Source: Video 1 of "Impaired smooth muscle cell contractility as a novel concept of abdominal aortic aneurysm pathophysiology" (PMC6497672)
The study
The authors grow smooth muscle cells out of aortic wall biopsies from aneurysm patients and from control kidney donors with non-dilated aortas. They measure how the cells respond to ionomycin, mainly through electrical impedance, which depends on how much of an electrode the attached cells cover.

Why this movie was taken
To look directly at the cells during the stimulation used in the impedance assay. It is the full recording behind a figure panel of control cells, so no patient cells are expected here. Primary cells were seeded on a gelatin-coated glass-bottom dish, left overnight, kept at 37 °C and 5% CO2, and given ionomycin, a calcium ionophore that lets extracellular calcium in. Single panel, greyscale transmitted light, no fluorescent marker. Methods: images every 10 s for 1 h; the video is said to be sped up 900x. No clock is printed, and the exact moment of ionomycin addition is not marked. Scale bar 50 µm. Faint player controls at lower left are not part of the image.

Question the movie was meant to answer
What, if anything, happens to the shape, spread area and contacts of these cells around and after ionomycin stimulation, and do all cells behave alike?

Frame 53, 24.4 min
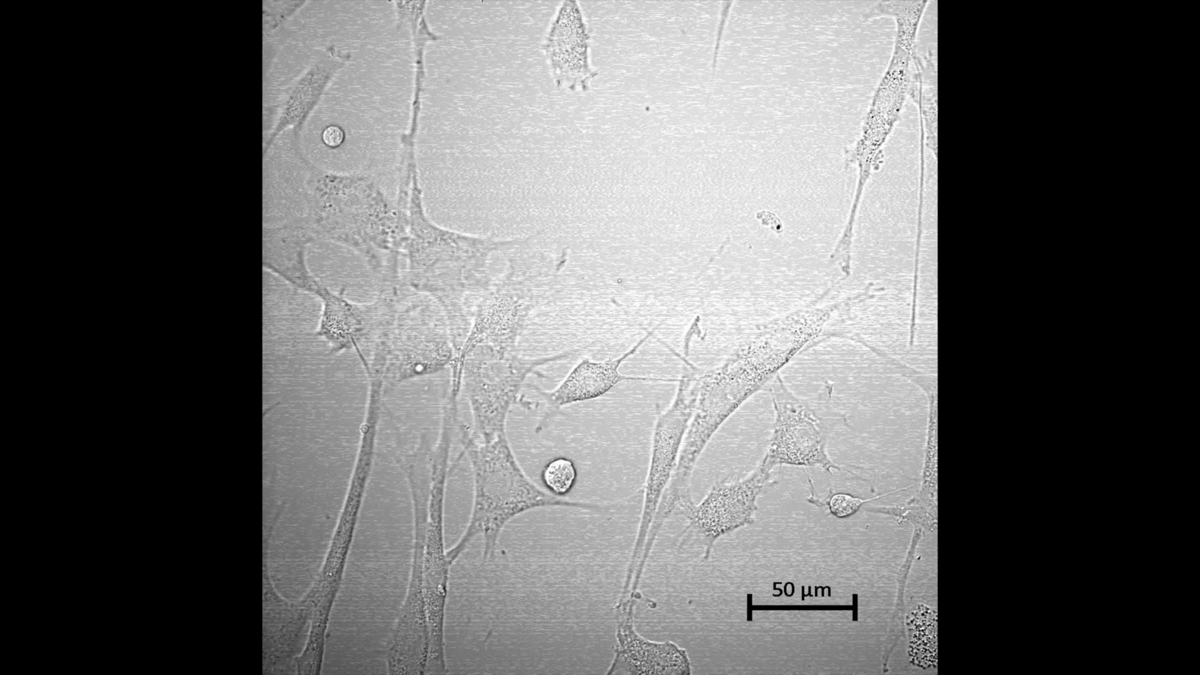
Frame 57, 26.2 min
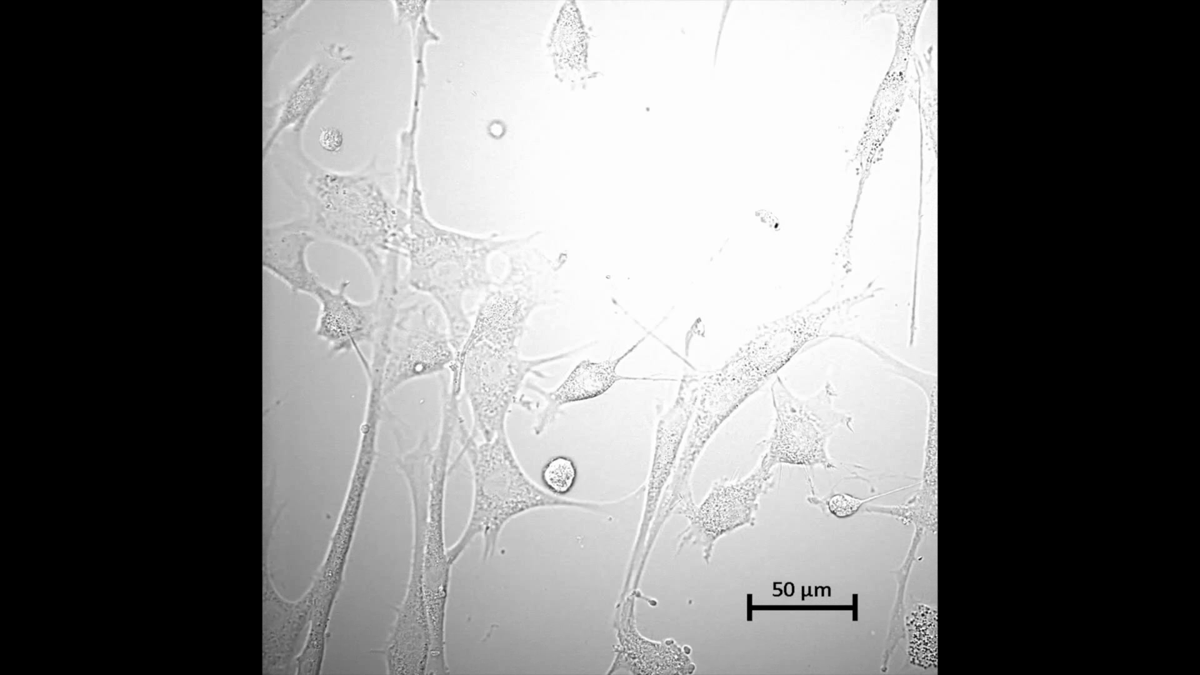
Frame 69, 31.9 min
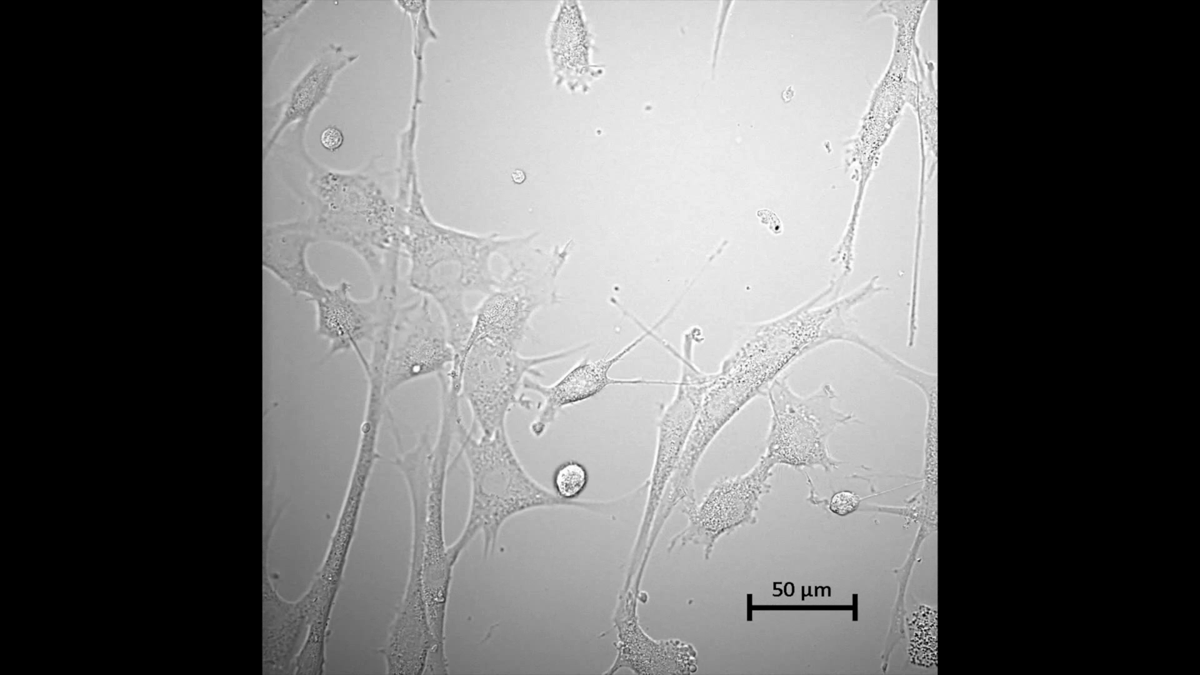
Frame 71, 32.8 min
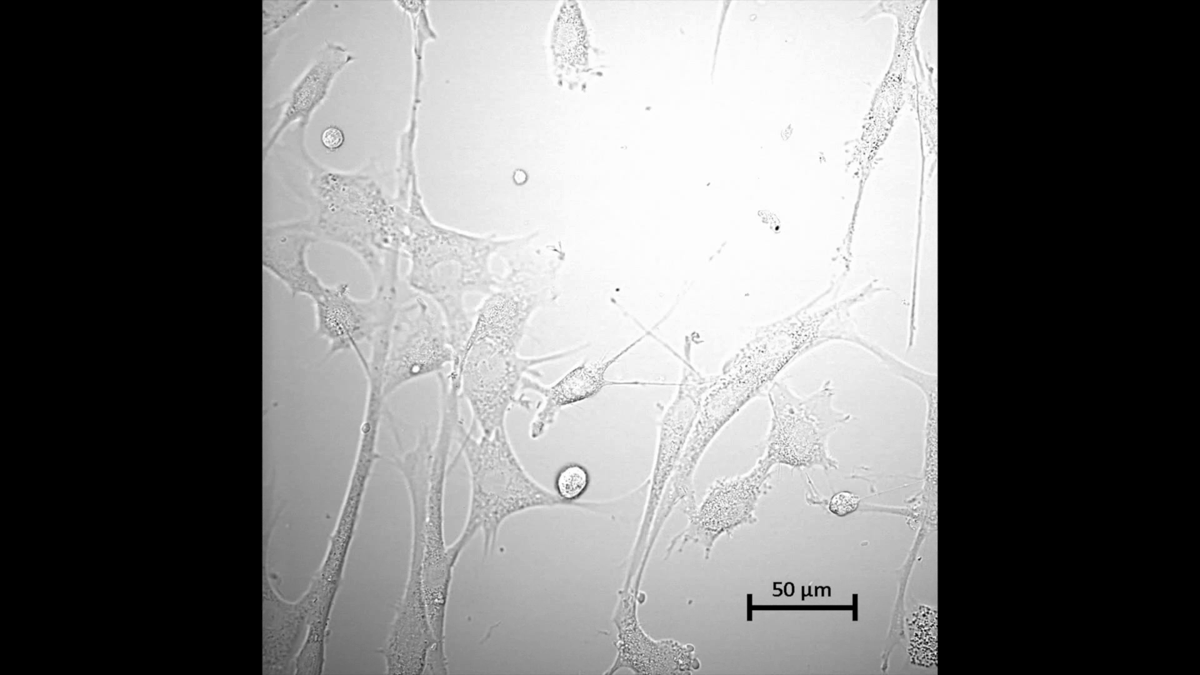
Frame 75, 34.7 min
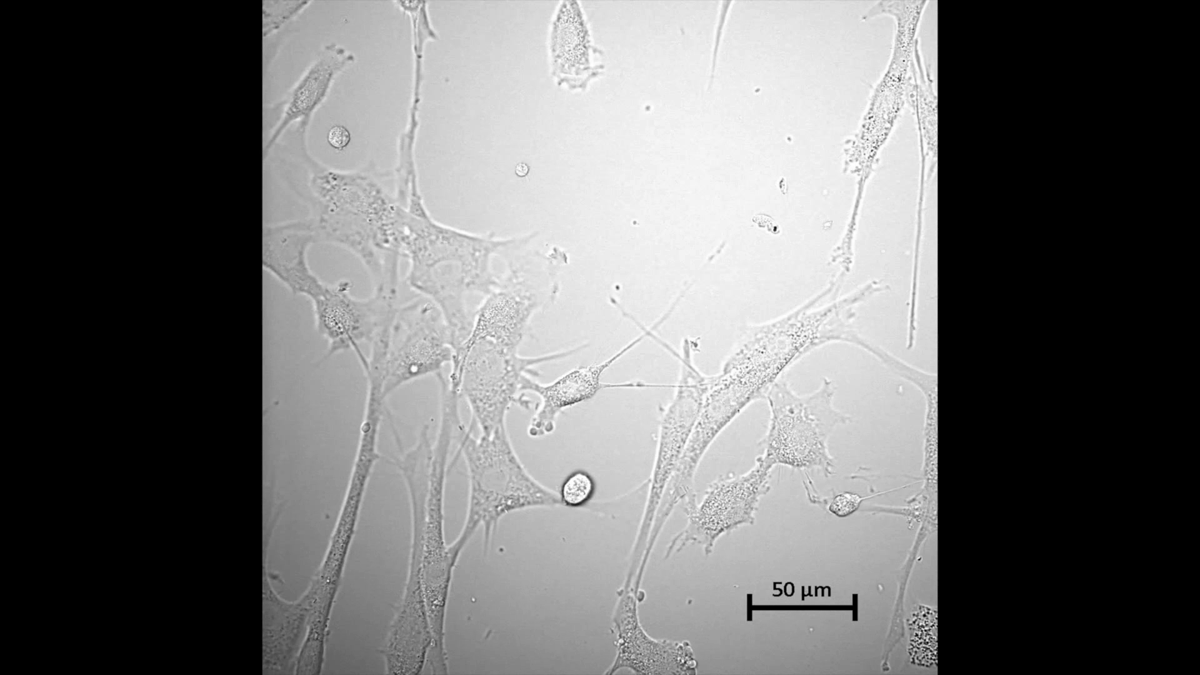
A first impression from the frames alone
Knobs and blebs appear on several non-touching cells in one window, then partly subside. The notes treat these changes one cell at a time. Seen together, the margin cell blebs from about 25 min, the small round cell roughens at 26 min, and knobs sit on the angular cell's process and the spindle's hook by about 32-35 min. The top-centre and upper-left cells carry knobs by 30-38 min. Many of these are smoother or finer by 43-48 min, and the small round cell is smooth again late. A floating body enters at 25.3 min, so the medium was moving. In general, raised calcium can increase cortical tension and disturb membrane-cortex attachment. A shared reversible cortical response, without whole-cell shortening, is therefore a plausible reading of the ionomycin effect. This is inference: the addition time is unmarked, and focus and glare also change.

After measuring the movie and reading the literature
Cell-edge knobs increase, but without common timing
Four of six listed muscle cells grow more knobs or blebs at their edges midway through this one movie, but they start at different times, only two of those four clearly recover, and whether the drug causes it cannot be tested without an untreated movie.

What cannot be tested comes first: there is no vehicle movie, calcium reporter, inhibitor or logged addition time, and no second movie. The cause of any bleb is open.

Control aortic smooth muscle cells were filmed for an hour around ionomycin stimulation. The first reader proposed that six separate cells develop knobs and blebs in one window from about 25 min and then partly recover.

The rise is there in 4 of 6 listed cells. The margin cell is nearly smooth to 24.4 min and carries discrete round blebs at 25.3 min. For three others I shuffled the frames and counted knobs before revealing the times. Mean counts before, within and after the window were 0.67, 2.29, 3.00 for the top-centre cell; 1.22, 2.57, 1.20 for the upper-left spindle; and 0.44, 2.00, 0.80 for the angular cell. This went against my first, more sceptical reading. Nominal p values for the rise are 0.007, 0.002 and 0.035, but frames are not independent.

The common onset is not shown. Top-centre knobs build gradually from 10-19 min and are strong at 21.6-23.4 min; the upper-left spindle has a tip knob from 5.6 min and rises further from about 26 min; angular blebs start at 31-35 min. The spindle's hook is bent by 11-15 min, then shortens and disappears. The small round cell looks rough as its rim fades, though glare correlates only weakly. An unlisted cell is knobbly throughout.

Recovery is clear in 2 of the 4: angular and upper-left. The margin score climbs to the end, and top-centre counts stay high.

Timing also weakens the drug reading at 25 min. Fig. 1d is captioned T0 before and T1-T3 after stimulation; by eye T1 is about 14-15 min into the movie, and T0 appears to precede frame 1. If so, addition came about ten minutes or more before the margin blebs. Fig. 2 shows the impedance drop largely complete within minutes. A delayed effect remains possible. Contacts part and cells retract after about 48 min, so "without whole-cell shortening" holds only for the earlier part.

The nearest opened study shows that a calcium ionophore enlarges existing blebs in a carcinoma line; another shows ionomycin disrupting actin in lymphoma cells. The source paper's passages and Figs 1-4 report contraction and impedance, not blebs.

Verdict: a real mid-movie increase in edge knobs in 4 of 6 cells of one movie; shared trigger and reversibility not established; drug cause untested.

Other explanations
(a) Slow, variable consequence of an ionomycin addition made before about 15 min: about 40%. FOR: rise in 4 of 6 cells; the free round cell becomes lobed and contacts part after about 45-48 min; ionophores affect blebs and cortex in other cells. AGAINST or missing: no vehicle movie; at least one cell knobbly from frame 1; the paper describes a response within seconds, and its impedance drop in Fig. 2a is largely complete within minutes.

(b) Synchronous, reversible response to an addition near 25 min: about 5%. FOR: margin blebs start at 24.4-25.3 min, a floating body enters at 25.3 min, and 3 of 3 blind-scored cells rise in the window. AGAINST: Fig. 1d T1, captioned post stimulation, matches about 14-15 min of the movie; onsets differ; 2 of 4 do not recover; no 25-min step in transient bodies (6, 7, 17, 5, 7, 1, 12, 12, 8, 3, 7, 14 per 5 min, a check, weak in glare).

(c) Focus, glare or compression artefact for all of it: about 5%. FOR: focus and brightness vary. AGAINST: discrete blebs in the margin and angular cells persist over many images. It may still contribute to the small round cell (correlations with glare only -0.31 and -0.41).

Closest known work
Nearest, passages opened: PMC7817837. The calcium ionophore 4-bromo-A23187 enlarged and prolonged blebs in already-blebbing DLD1 cells. Same: ionophore and blebs. Differs: carcinoma line, a different ionophore, calcium and actin reporters, controls, 10-min window.

PMC3918691 (passages opened): ionomycin disrupted actin within 10 min and caused microparticle release in S49 lymphoma cells. Same: ionomycin, cortex and budding. Differs: suspension cells, faster.

PMC6391022 (passages opened): notes blebs in spreading and cytokinesis; different system.

PMC10778383 (abstract only): only a subset of HT1080 cells blebs when induced; different inducer.

PMC6497672 (source, opened): same movie, reports contraction, no blebs found in text.

Left as new: only that 4 of 6 listed control aortic smooth muscle cells in one uncontrolled movie show more edge knobs at mid-recording, with 2 of 4 recovering.

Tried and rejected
First knob detector: angular region contaminated by the passing round cell and texture counted as knobs; replaced by tighter regions, still contaminated for the angular cell at 10-20 min, then by blind counts. Early montages missed the top-centre and hook targets; redone in a check. Registration jumped in some frames after 107 and was not used. Transient-body counts gave no addition mark and are unreliable in glare. My first claim that the round cell's roughness is largely focus was weakened by a check. My first 17% for a late ionomycin effect was raised after the blind scores went against it.

